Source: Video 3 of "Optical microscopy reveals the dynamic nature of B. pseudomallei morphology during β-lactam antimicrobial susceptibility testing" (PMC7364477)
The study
The authors film live Burkholderia pseudomallei strains, drug-resistant and susceptible, in broth with or without β-lactam antibiotics, and ask how cell shape and growth respond and whether shape could help rapid susceptibility testing.

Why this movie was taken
It shows strain 724644 (human isolate, intermediate to amoxicillin-clavulanic acid, MIC 16/8 µg/ml) in cation-adjusted Mueller Hinton broth with 4/2 µg/ml of that drug, a quarter of the MIC. Imaging is label-free, with no fluorescent marker, in one well of a 96-well plate at 35 °C on an oCelloScope; each time point comes from 10 images in a tilted plane. Single panel; the printed clock runs from 00:01 to 20:01 (hh:mm). Growth readings were taken every 20 min. No scale bar is visible.

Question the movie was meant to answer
Do the shape, length and number of the bacteria change over time at this drug concentration, and if so when?

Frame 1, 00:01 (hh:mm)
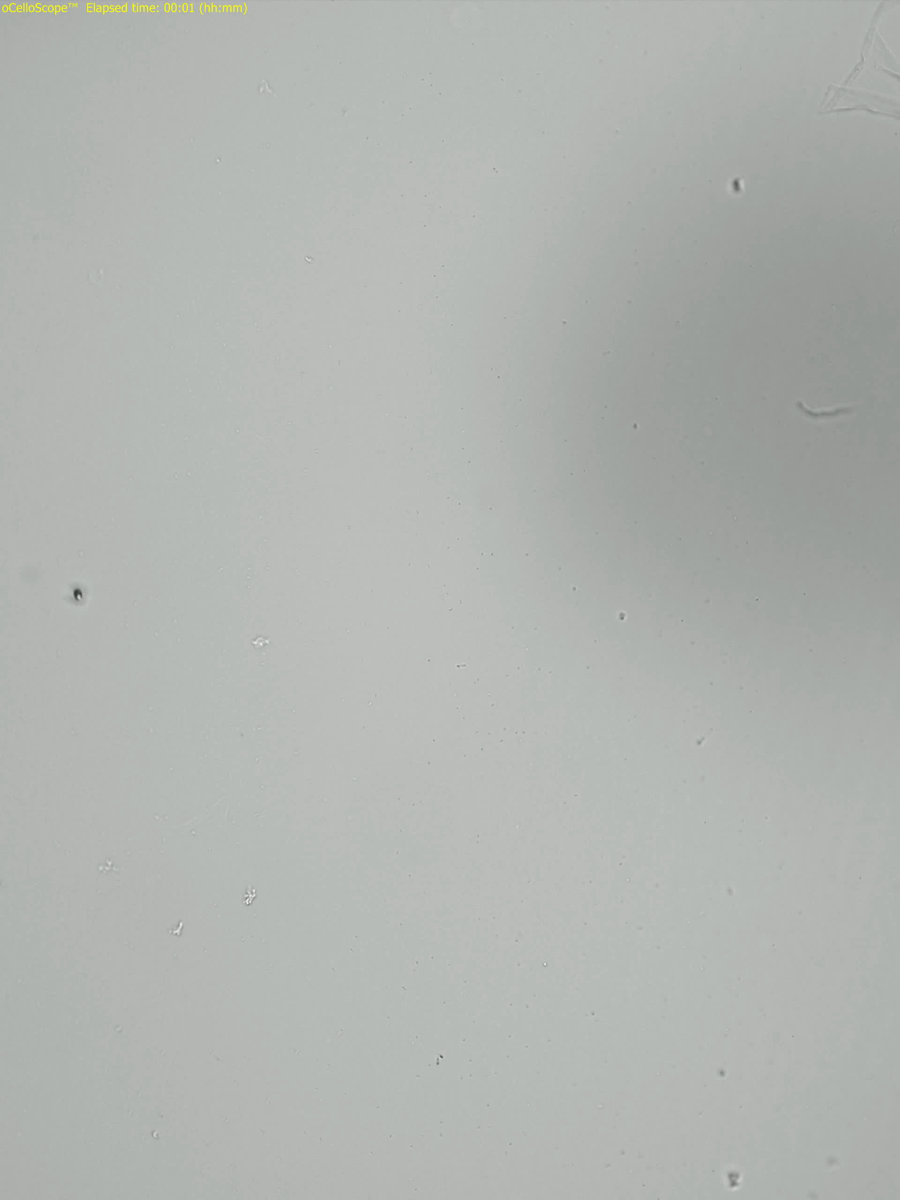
*Burkholderia pseudomallei* is a motile Gram-negative rod that elongates by inserting new peptidoglycan along its side wall, then divides by building a septum at mid-cell. Penicillin-binding proteins cross-link the wall in both steps, with PBP3 dedicated to the septum. Amoxicillin acylates these enzymes, while the cell's β-lactamase, chiefly PenA, destroys the drug in the periplasm; clavulanate inactivates PenA and so protects amoxicillin. The experiment asks what happens when that contest is tilted only partly toward the drug, at a quarter of the MIC. If septation is hit harder than elongation, cells should keep growing without dividing and form filaments, as in other Gram-negative rods when PBP3 is blocked; if PenA or spare PBPs cope, short rods should multiply; if the wall fails, cells should bulge and lyse.

At one minute, the population is still a sparse inoculum. Tiny, well-separated specks, probably single cells or pairs seen by their refraction, are scattered through the broth, with no filaments or microcolonies among them. They are too small here to resolve rod shape, and some may be particles; the larger clumps and the curved strand are probably debris. The drug has had almost no time to act, so this is the baseline for number and length.

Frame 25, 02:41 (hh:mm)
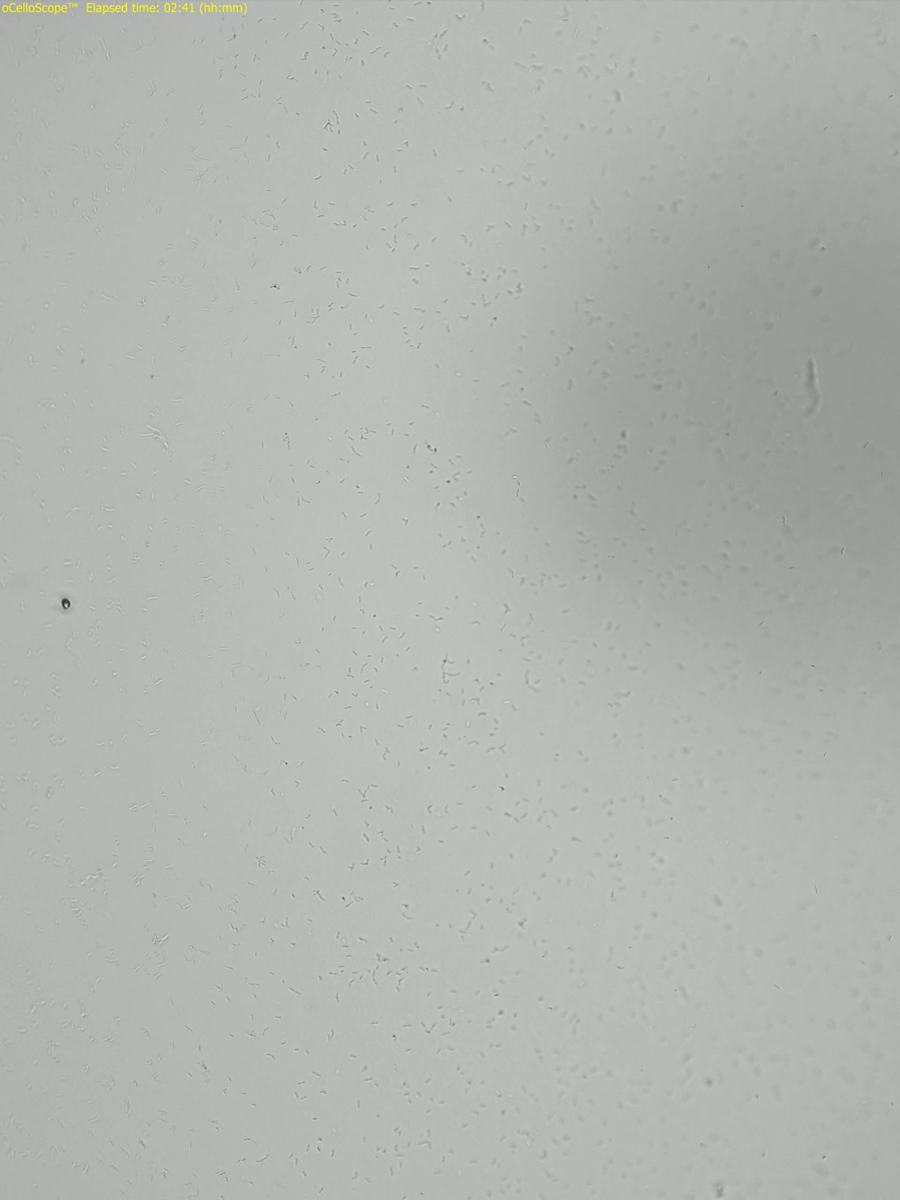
The bacteria are first settling onto the well floor and then, coming out of lag, building wall and mass despite the drug. In the band of the tilted image plane that is sharp, the specks more than double in the first hour (about 100 to 240) and pass 500 by now. The rise is steady rather than accelerating, many new specks appear where no cell lay nearby, and typical length does not change for the first 100 minutes. Most of the early gain is therefore sedimentation, not division.

After about 01:40 the specks become recognisable rods. Typical length has at least doubled since then, and the longest tenth are nearly three times longer than at the start, though some of those are touching cells. Side-wall synthesis is working, so amoxicillin at this dose has not inactivated the elongation machinery. Some rods lie end to end or in small angled groups, which could be division or chance contact, since I cannot follow a septum closing.

The lengthening could still be ordinary enlargement on leaving lag, or the first sign of delayed septation. In other work with this instrument, drug-free *B. pseudomallei* did not elongate, whereas amoxicillin-clavulanate made filaments (PMC6299660). No bulges or obvious lysis are visible.

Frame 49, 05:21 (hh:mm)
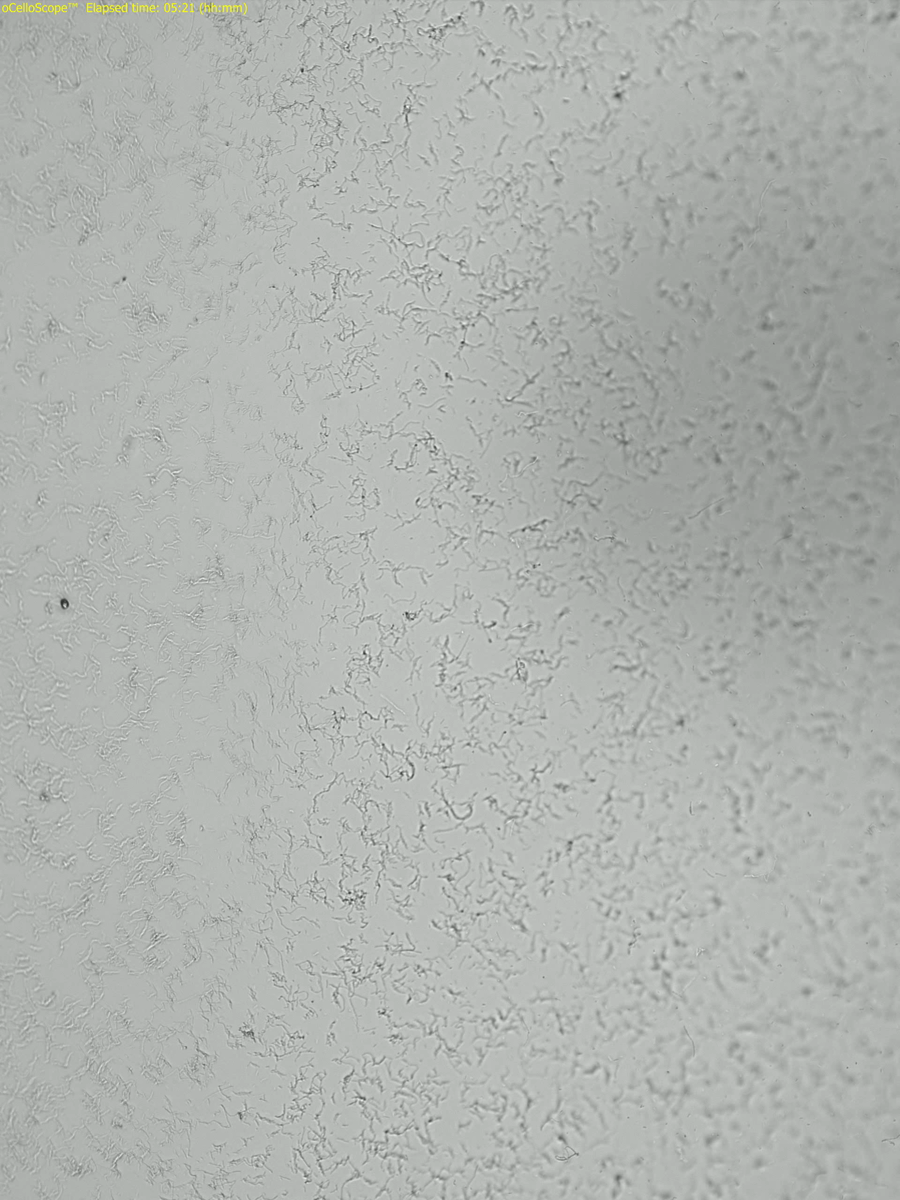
Rods anchored to the well floor are elongating faster than they visibly divide, so separate rods become long, kinked strands that meet in small open networks. Isolated, unbranched rods that could be followed for about 80 minutes typically grew two- to threefold, some about fourfold, as smooth curved strands without a visible break, while a few neighbours stayed short. The area covered by cells rises about sevenfold in this interval, and because these rods keep their places, that growth is local rather than new settling.

Continued side-wall synthesis with delayed septation fits the smooth strands. In earlier work amoxicillin-clavulanate made filaments in this species, while drug-free cells did not elongate (PMC6299660). Partial PBP3 inhibition is a guess, since the amoxicillin target here is not known. The sharp angles and side arms favour some division, with daughters attached or pushing past one another, since one undivided filament would not normally branch. Septa are not resolved, so filaments and chains probably coexist.

Not every cell is fixed. A few long strands show at one time point only, around 04:00, as doubled outlines typical of drifting cells, and from about 04:40 small specks appear between the networks, perhaps short daughters or loose cells. Surviving PenA activity or uninhibited PBPs probably sustain the growth. I see no clear bulging; dark spots at junctions may be overlapping cells.

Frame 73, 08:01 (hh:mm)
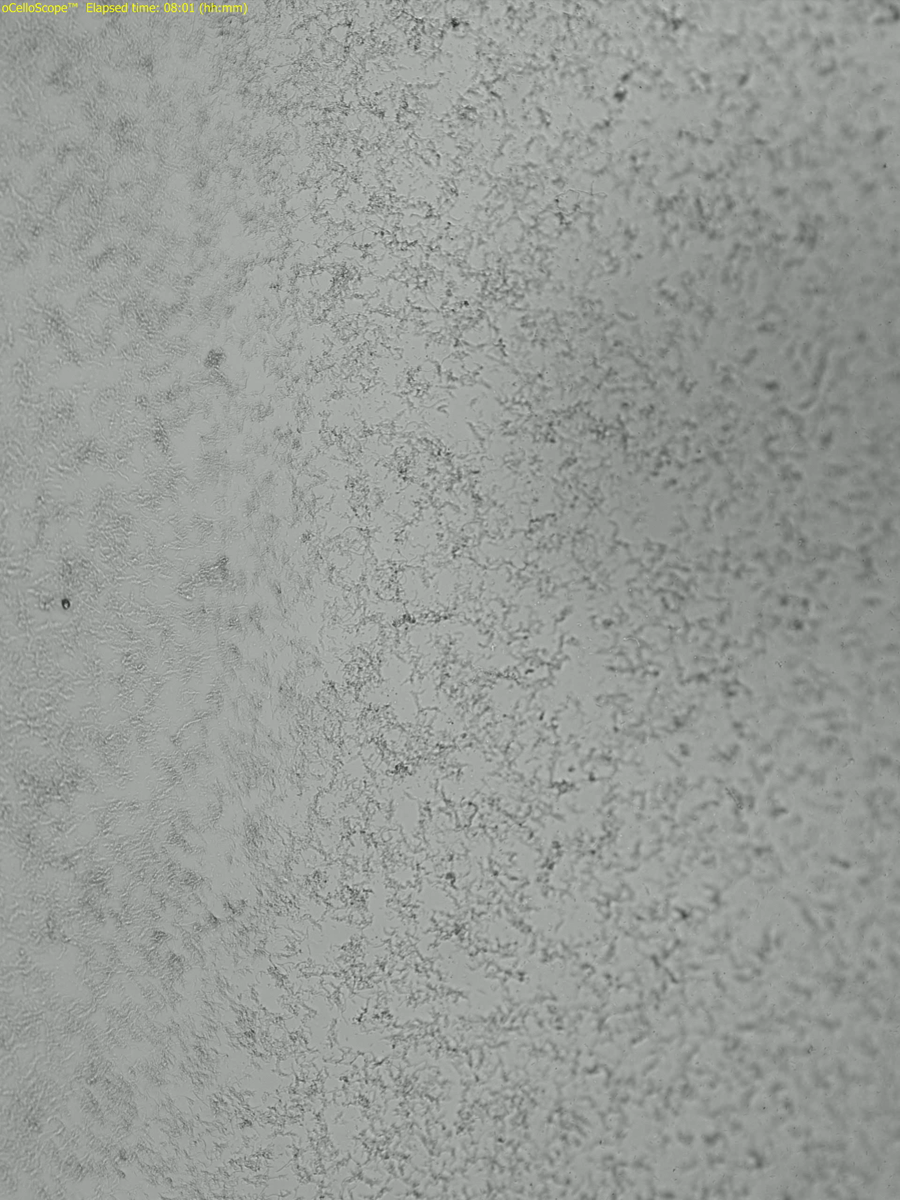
The bacteria are still multiplying, and the population is changing from separate branching strands to a nearly continuous mat on the well floor. Until about 07:20, existing networks mostly keep their places while they thicken, darken and fill in, so daughters are being added locally. After that the mat looks finer-grained and lower in contrast: small separate elements in the gaps rise by almost half in an hour while the covered area stays level.

Light through the field begins to fall at about 06:00 and is about 14% below the starting level by now, with the steepest step near 07:40. The mat itself blocks some of it, and suspended cells making the broth turbid probably account for much of the rest. The fine grain could be short rods released by division, which would mean septation is recovering, perhaps as PenA or cell density reduces free amoxicillin. In earlier work a resistant strain made short filaments in amoxicillin-clavulanate during the initial logarithmic phase (PMC6299660), so a passing filament stage is plausible. Overlap and scattering from cells above could also produce the grain, so I would not call it a return to normal rods. Long filaments do not dominate, and the few smooth strands can no longer be followed in the crowd. I see no widespread clearing or bulging, so any lysis is outpaced by growth.

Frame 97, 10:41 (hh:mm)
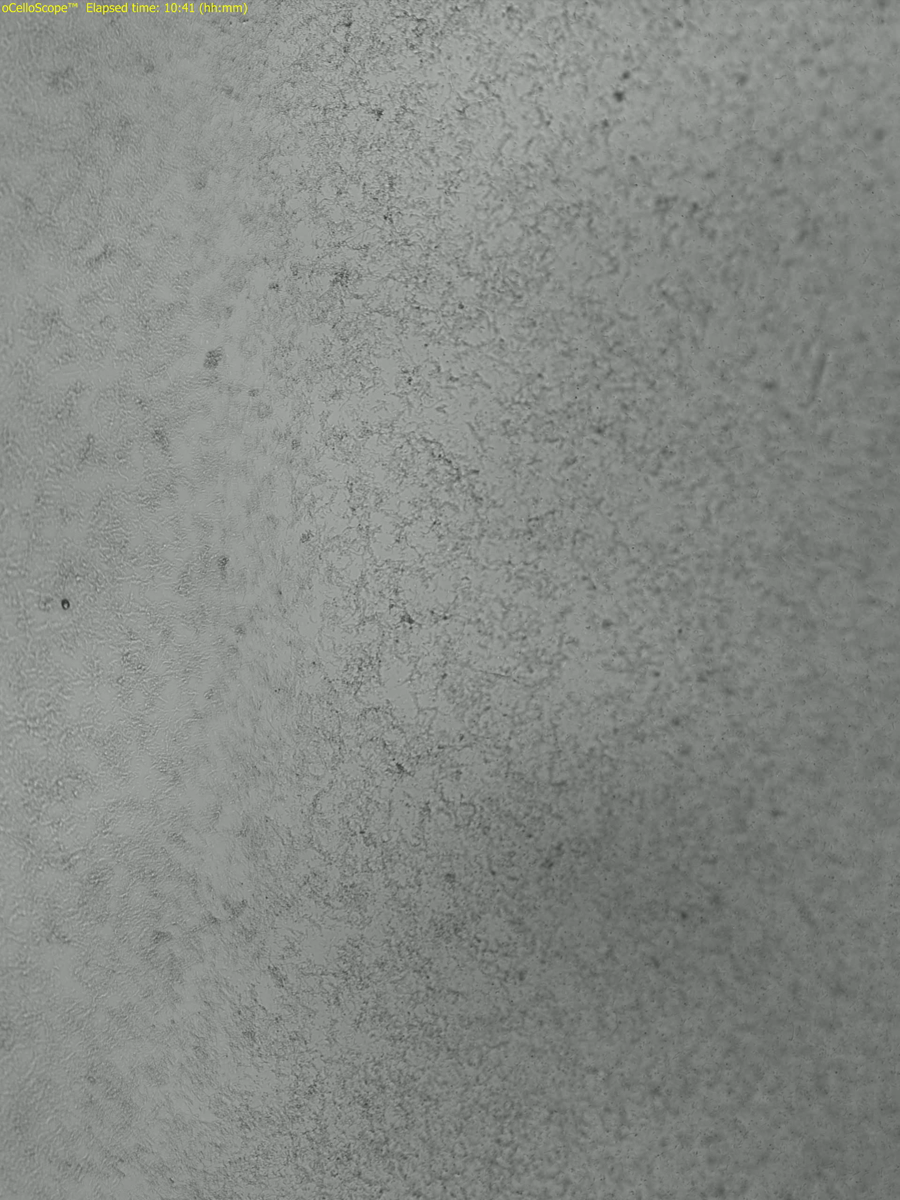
Growth is shifting from the well floor into the broth above it. The floor mat no longer spreads: its darker junctions keep their places, while the strands fade and fine grain fills the gaps between them. From about 10:00 small specks that differ at every time point crowd those gaps, so cells are now moving freely just above the mat.

The broad round shadow at the edge of the field is not part of this, since it is present from the first minute before there are enough cells to shade anything, and lies in the same place in the study's other wells. The real new shade begins at about 08:20 over another part of the mat and builds there, until its core passes roughly a quarter less light than the field average, relative to the start. A dense cloud of suspended cells collecting over that part is the best explanation, although a patchy film at the air surface would look similar. *B. pseudomallei* is flagellated and prefers oxygen, so swimming toward air or slow convection could gather the cells; I cannot tell which.

Free small cells suggest that many daughters now separate, so septation probably works at this dose. The grain still cannot be sized as single rods. The fading strands look veiled by cells overhead rather than lysed, since the field keeps darkening; scattered lysis would be hidden.

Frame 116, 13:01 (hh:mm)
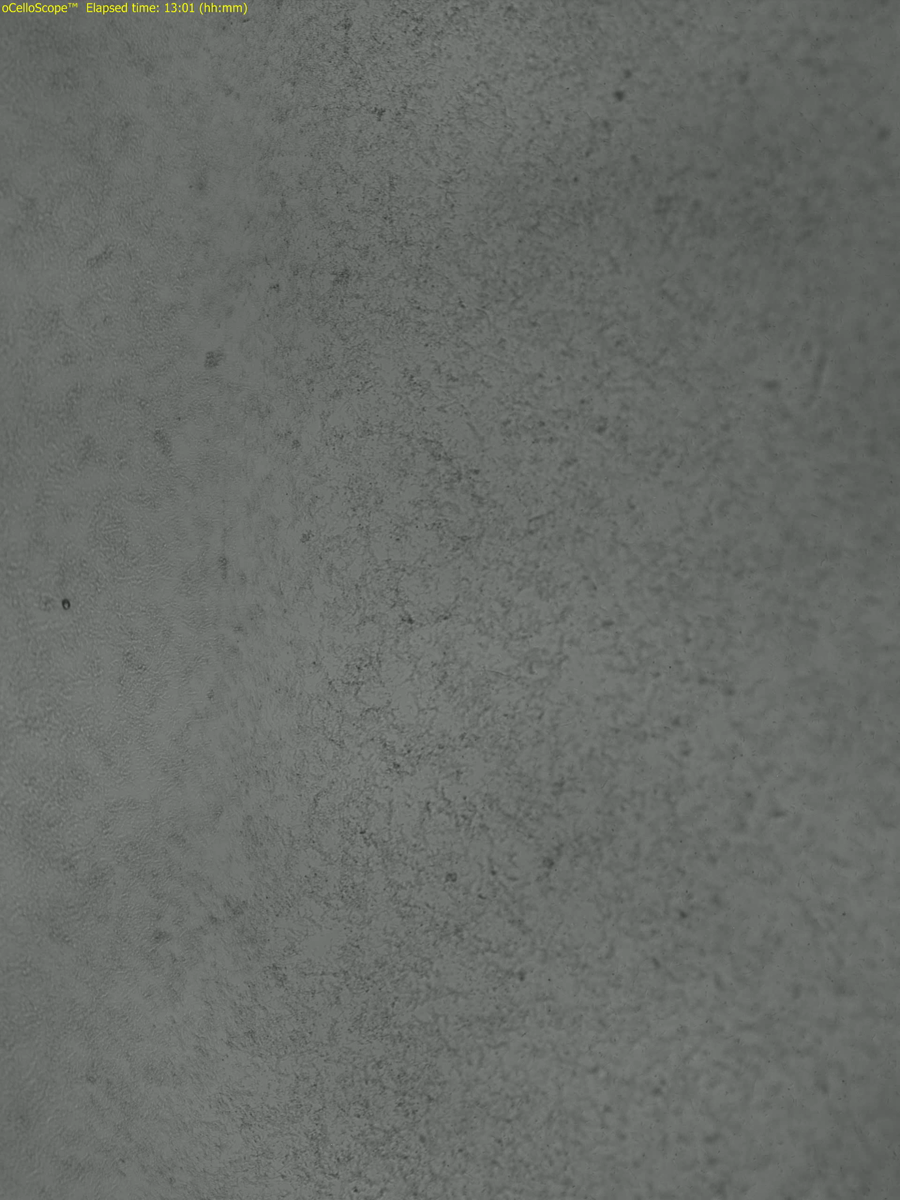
The suspended population is still getting denser and now shades the whole field, including the side that had stayed brightest. Light drops by about 5% in the first 40 minutes, nearly all of it by 11:00, then falls steadily from 11:20 to now by another sixth. The dense patch over one part of the mat weakens from about 11:40 and has mostly dispersed by 12:20, while a broad band elsewhere darkens, so cells are being redistributed as well as added. This supports a mobile cloud over a fixed surface film, although a patchy pellicle at the air interface could add shade.

The floor mat looks static: its dark clumps hold position while the strands between them lose contrast, probably veiled by cells above. Continued growth suggests the drug is no longer limiting. Clavulanate is unstable and decays faster in warm, complex media, but losses measured at 25 °C were only about a third over 42 hours (PMC6466556), so how much remains here is unknown. Newly made PenA could probably destroy the remaining amoxicillin if clavulanate has fallen far enough. Single-cell length is now unreadable, so these frames cannot show whether filaments have resolved into short rods. I see no clearing that would indicate mass lysis.

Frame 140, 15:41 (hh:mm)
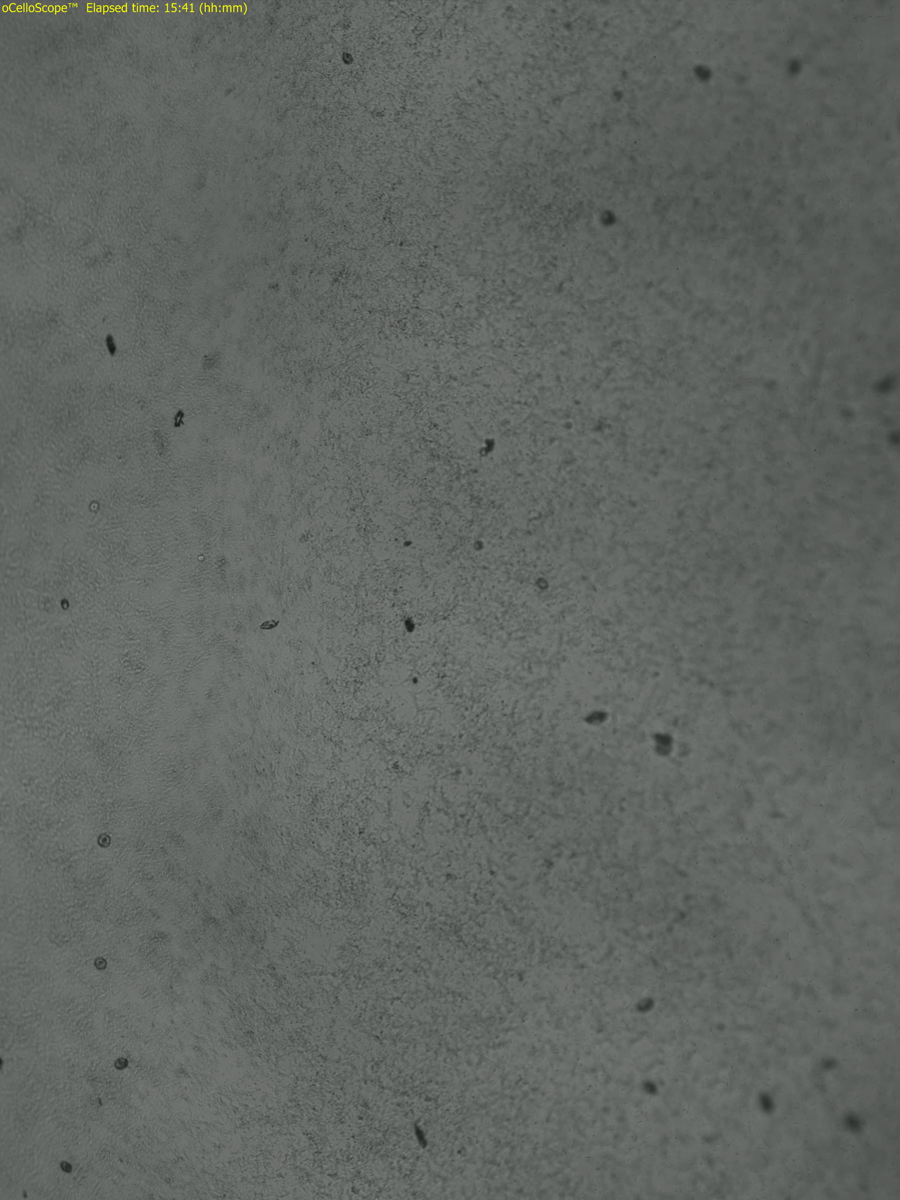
The culture appears to be entering stationary phase, and its chemistry is probably now changing the broth. Shading holds level from about 13:20 to 14:00, then deepens only slightly, and the floor mat stays in place, so net growth has slowed. Light scatter cannot show whether division has stopped.

The new event is a burst of compact bodies, some angular or spindle-shaped and others round and ring-like. The first appear as specks at about 13:20, 27 well-defined ones are visible by 14:20, and no clear ones are added after that. They keep enlarging in place at a falling pace: their outlines gain about a quarter in the 20 minutes to 14:40 and a further third by now, while an old debris particle nearby keeps its size. A single burst of nucleation followed by slowing growth fits mineral crystals drawing on a limited supply, rather than filaments or swollen cells, for which they look too large. One forms at an existing mat junction, perhaps a nucleation site.

Several *Burkholderia* are known to make quorum-controlled oxalate that offsets excreted ammonia (PMC5028181), so calcium oxalate is plausible in this calcium-adjusted broth. Alkaline magnesium-ammonium phosphate is another candidate, and bubbles or dense aggregates could explain the round ones. Another turbid well of the study, whose cells had stayed short, forms similar bodies as its own shading levels off, so they need not be a drug effect. I see no mass clearing.

